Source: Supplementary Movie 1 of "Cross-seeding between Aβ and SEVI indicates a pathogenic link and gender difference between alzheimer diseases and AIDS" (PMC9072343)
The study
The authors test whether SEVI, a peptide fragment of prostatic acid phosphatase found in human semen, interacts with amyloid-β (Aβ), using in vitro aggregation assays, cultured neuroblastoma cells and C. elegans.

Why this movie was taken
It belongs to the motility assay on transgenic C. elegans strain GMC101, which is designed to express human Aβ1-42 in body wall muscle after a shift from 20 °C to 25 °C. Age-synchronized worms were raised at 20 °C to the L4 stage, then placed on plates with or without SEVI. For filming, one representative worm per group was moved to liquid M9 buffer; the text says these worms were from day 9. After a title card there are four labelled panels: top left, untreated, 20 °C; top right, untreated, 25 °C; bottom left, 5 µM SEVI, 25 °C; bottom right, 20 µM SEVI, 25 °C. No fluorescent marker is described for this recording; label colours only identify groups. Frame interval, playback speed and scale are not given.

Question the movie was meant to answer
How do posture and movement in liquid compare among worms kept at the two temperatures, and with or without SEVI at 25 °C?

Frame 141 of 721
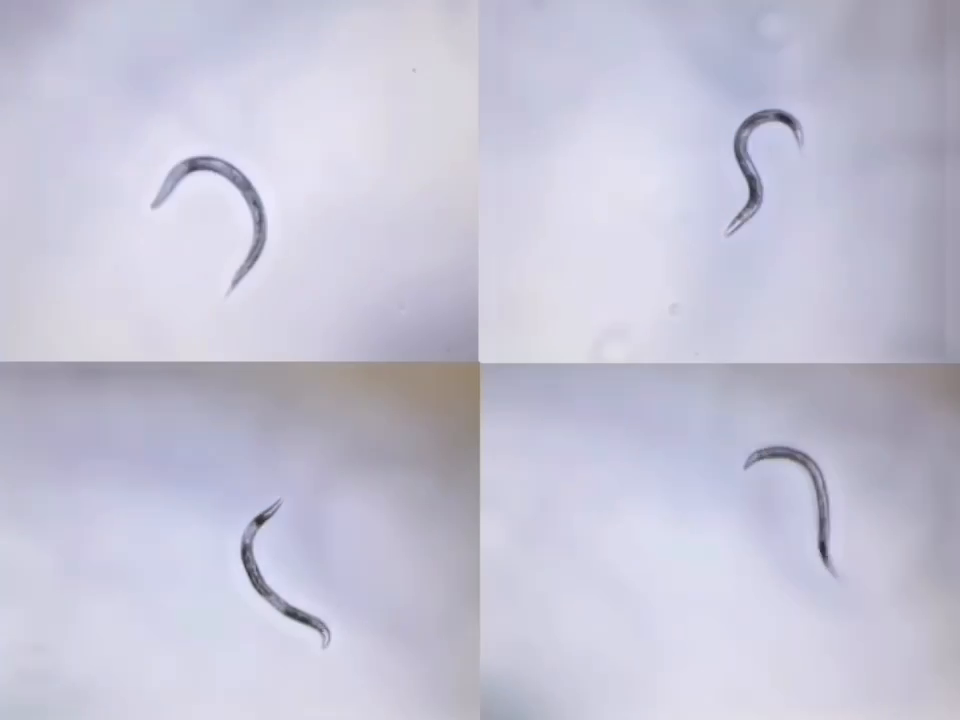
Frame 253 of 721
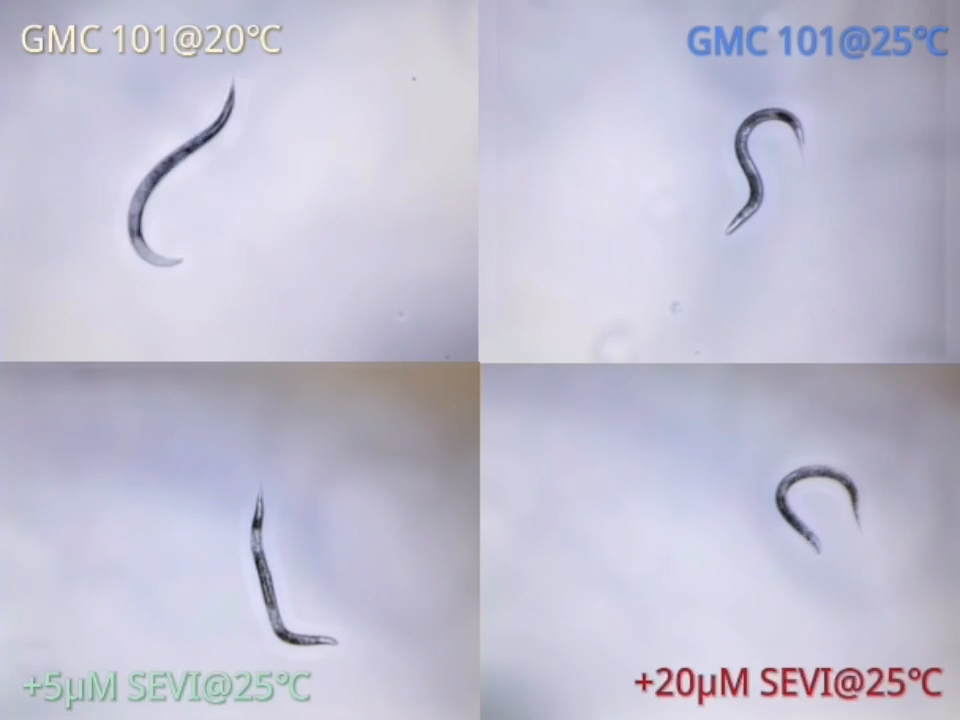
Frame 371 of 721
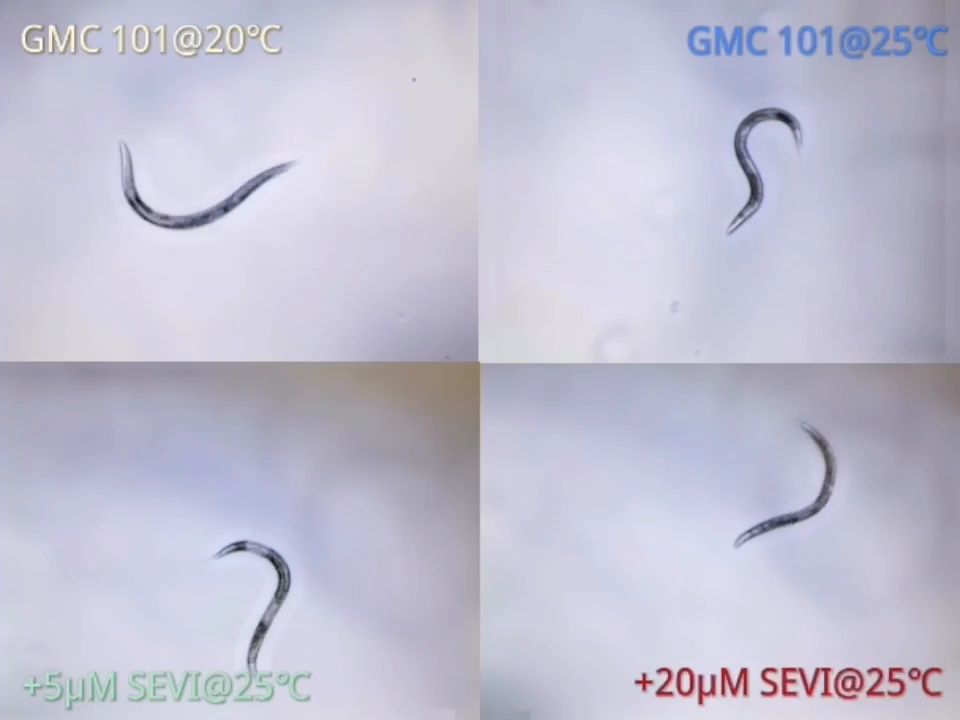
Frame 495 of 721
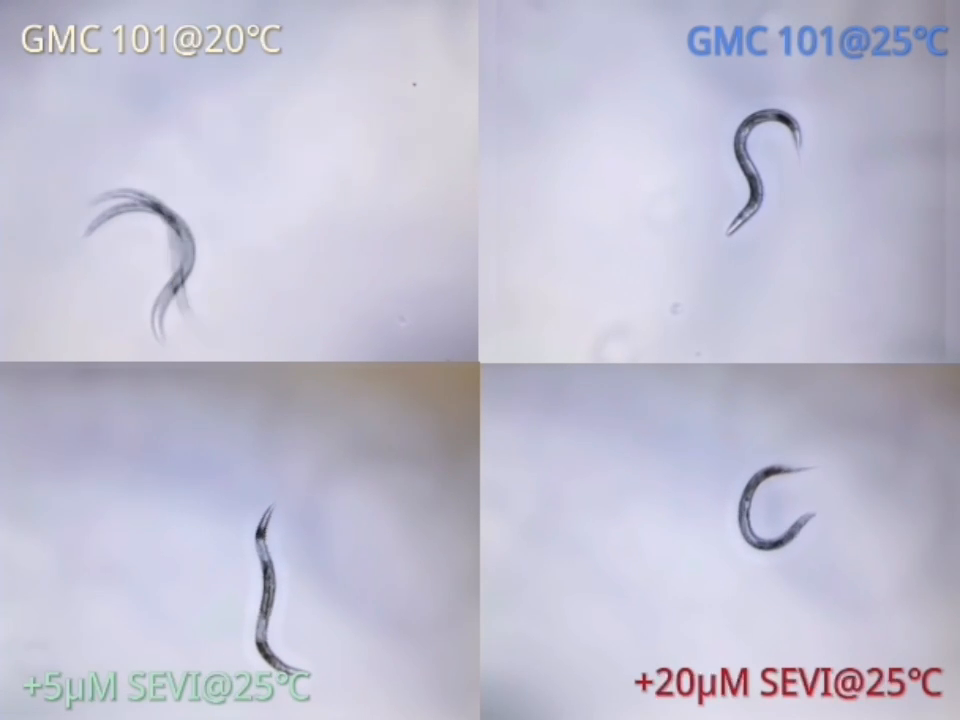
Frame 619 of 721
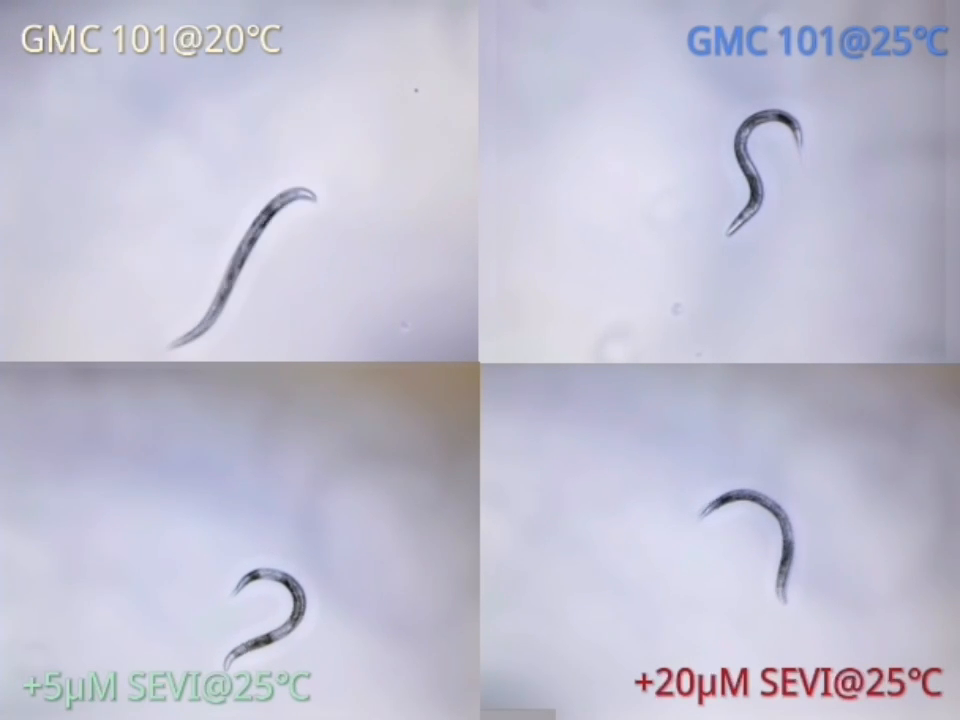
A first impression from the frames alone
Head bends toward one side often stall or fade behind the head, while bends to the other side regularly become full hooks. Seen: from about frames 215 to 310 the worm holds a sharp kink just behind the probable head with the rest of the body almost straight. By frame 330 the kink has faded without a full C forming on that side. A similar held foot-like bend at 391-412 also resolves without a deep C. On the opposite side, strong bends reach the deep hook near frames 175, 359, 451 and 611. The weak side is not incapable, because a deep C forms on it around 535. Known: in C. elegans, dorsal and ventral muscle have separate motor neuron classes, and proprioceptive coupling helps pass bends backward. Inference: the fault could be side-selective, intermittent failure to pass a head bend backward, more specific than slow or irregular movement. Patchy muscle damage on one side would look similar.

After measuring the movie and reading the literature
Worm's bends stall on one side only
In one swimming worm of a strain that makes an Alzheimer's peptide in its muscles, four of four bends toward one side ran the length of the body, while four of four bends toward the other side built up slowly a quarter of the way down the body and mostly died out before or at the middle.

What cannot be settled comes first. This is one worm with four bends to each side. There is no aged worm without Aβ, no nerve or muscle signal, no visible vulva, and the second movie cannot be scored because its worms touch and cross. Cause and mechanism are therefore untested.

The posture itself is real. I traced the midline of the 5 µM SEVI worm in 288 of 288 decoded frames and mapped its curvature. The blunt, clear end leads the waves and the other end is a whip, so the kinked end is the head. Four of four bends to the strong side travelled the body, reaching 4.5-6.5 rad per body length at 55% of the way down. Four of four bends to the other side peaked at 25-27% of the body and reached only 0.3, 0.5, 2.6 and 1.8 there. Five segmentation settings gave the same split.

The claim needs narrowing in two ways. At 45% of the body the sides overlap: the third weak bend reached 4.5 and the third strong bend only 2.3. So two weak bends fade almost completely and two pass in reduced form. And the deep C at frame 535, offered as proof that the weak side is capable, is mainly two separate bends with a flatter middle.

Two other worms act as controls for the method. The 20 µM worm is biased to one side but passes bends on in 10 of 10 scored cases, and the 20 °C worm kept at least half the bend at 45% in 26 of 26. The block is thus in one of three moving worms.

Behind the stall the tail half keeps going: eight bends per side at 60% and 78% against four at the quarter point, stable over most detection settings, while the 20 µM worm has equal numbers. This resembles two-frequency undulation, made by blocking the neck with light and seen without the block in a few mutants.

I favour a regional one-sided weakness near mid-body, in muscle or its motor input, over a pure failure to pass the bend back, but not strongly. Against it, strong-side swings that do not come from the head are also small at mid-body. Age-related one-sidedness, known in wild type, remains possible.

The source paper reports paralysis, touch classes and stills, not curvature or side. What is left as new is a spontaneous, one-sided stall at a fixed point in an Aβ-strain worm. The decisive test is the same map in many worms, with vulva side marked, aged non-Aβ controls and muscle calcium imaging.

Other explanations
1. Side-selective failure of motor neurons to pass a bend back (the first reader's reading), about 25%. FOR: 4 of 4 strong v 0 of 4 weak bends at full strength at 55%; extra tail-half bends during stalls. In PMC5780042 blocking neck motor neurons uncouples head and tail, and removal of dorsal B neurons alone always left the tail coiled. AGAINST: that paper gets the same uncoupling by blocking neck muscle only, so posture cannot tell nerve from muscle; 2 of 4 weak bends do pass in part.

2. Ordinary individual or age-related one-sidedness, or repeated turn-like or resting holds, about 20%. FOR: swimming asymmetry rises with age in wild type (PMC4102393); the 20 µM worm is also biased to one side (at 25%: below -2 in 49-51% of frames, above +2 in 1%). AGAINST: a simple bias does not predict a stop point; the 20 µM worm passes its bends on. No aged non-Aβ worm is available, so not excluded.

3. Contact with glass or debris, about 8%. FOR: the worm travels little; the kink stays within about 32 by 14 px. AGAINST: mean body position varies by 2% while its laboratory height shifts 32 px (about 15% of a body length), and opposite bends sweep through.

4. Segmentation or out-of-plane artefact, about 5%. AGAINST: constant length, visible by eye, survives five settings.

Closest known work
Nearest: PMC5780042 (passages opened). Blocking neck muscle or neurons with light stops head waves in the neck while the tail undulates faster and the head slows. It also occurred without the light block in a few uncoordinated mutants (unc-7 or unc-9; one unc-49 case). Same: front stall with extra tail-half bends. Different here: the stall is on one side, in an Aβ-strain worm, with no imposed block. That one-sidedness at a fixed point is all that is left as new, in 1 worm.
PMC4102393 (passages opened): whole-body swimming asymmetry, rising with age. Different: no stop point along the body.
PMC6173582 (passages opened): AS motor neurons, dorsal side; activation biases dorsally, inhibition blocks the wave. Different: imposed manipulation.
PMC8560089 (passages opened): bending and unbending last unequal times in normal worms. So the slow build and fast release is not new in itself.
PMC3519830 (passages opened): GMC101, Aβ aggregates along the whole body, paralysis. No kinematics in the passages read.
Searches on Aβ, dystrophic and aged worms showed no title or opening with a one-sided block; the search covers titles and abstracts only.

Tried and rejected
First segmentation failed in the upper panels; redone. Pooling all 20 °C frames was rejected because head/tail identity swaps after about frame 390; split into two blocks, leaving out frames 385-515. In that worm head and tail were assigned from wave direction only. Ratio alone was rejected as the main measure because its denominator differs between sides; absolute values added. Straightened average searched for a notch or scar: none; a 1-pixel bump near 57% is too faint to call the vulva. Outside obstacle tested in laboratory v body coordinates. Agar movie motion map gave no curvature. A spatial-background threshold check merged blobs and was not used; replaced by five full re-segmentations.

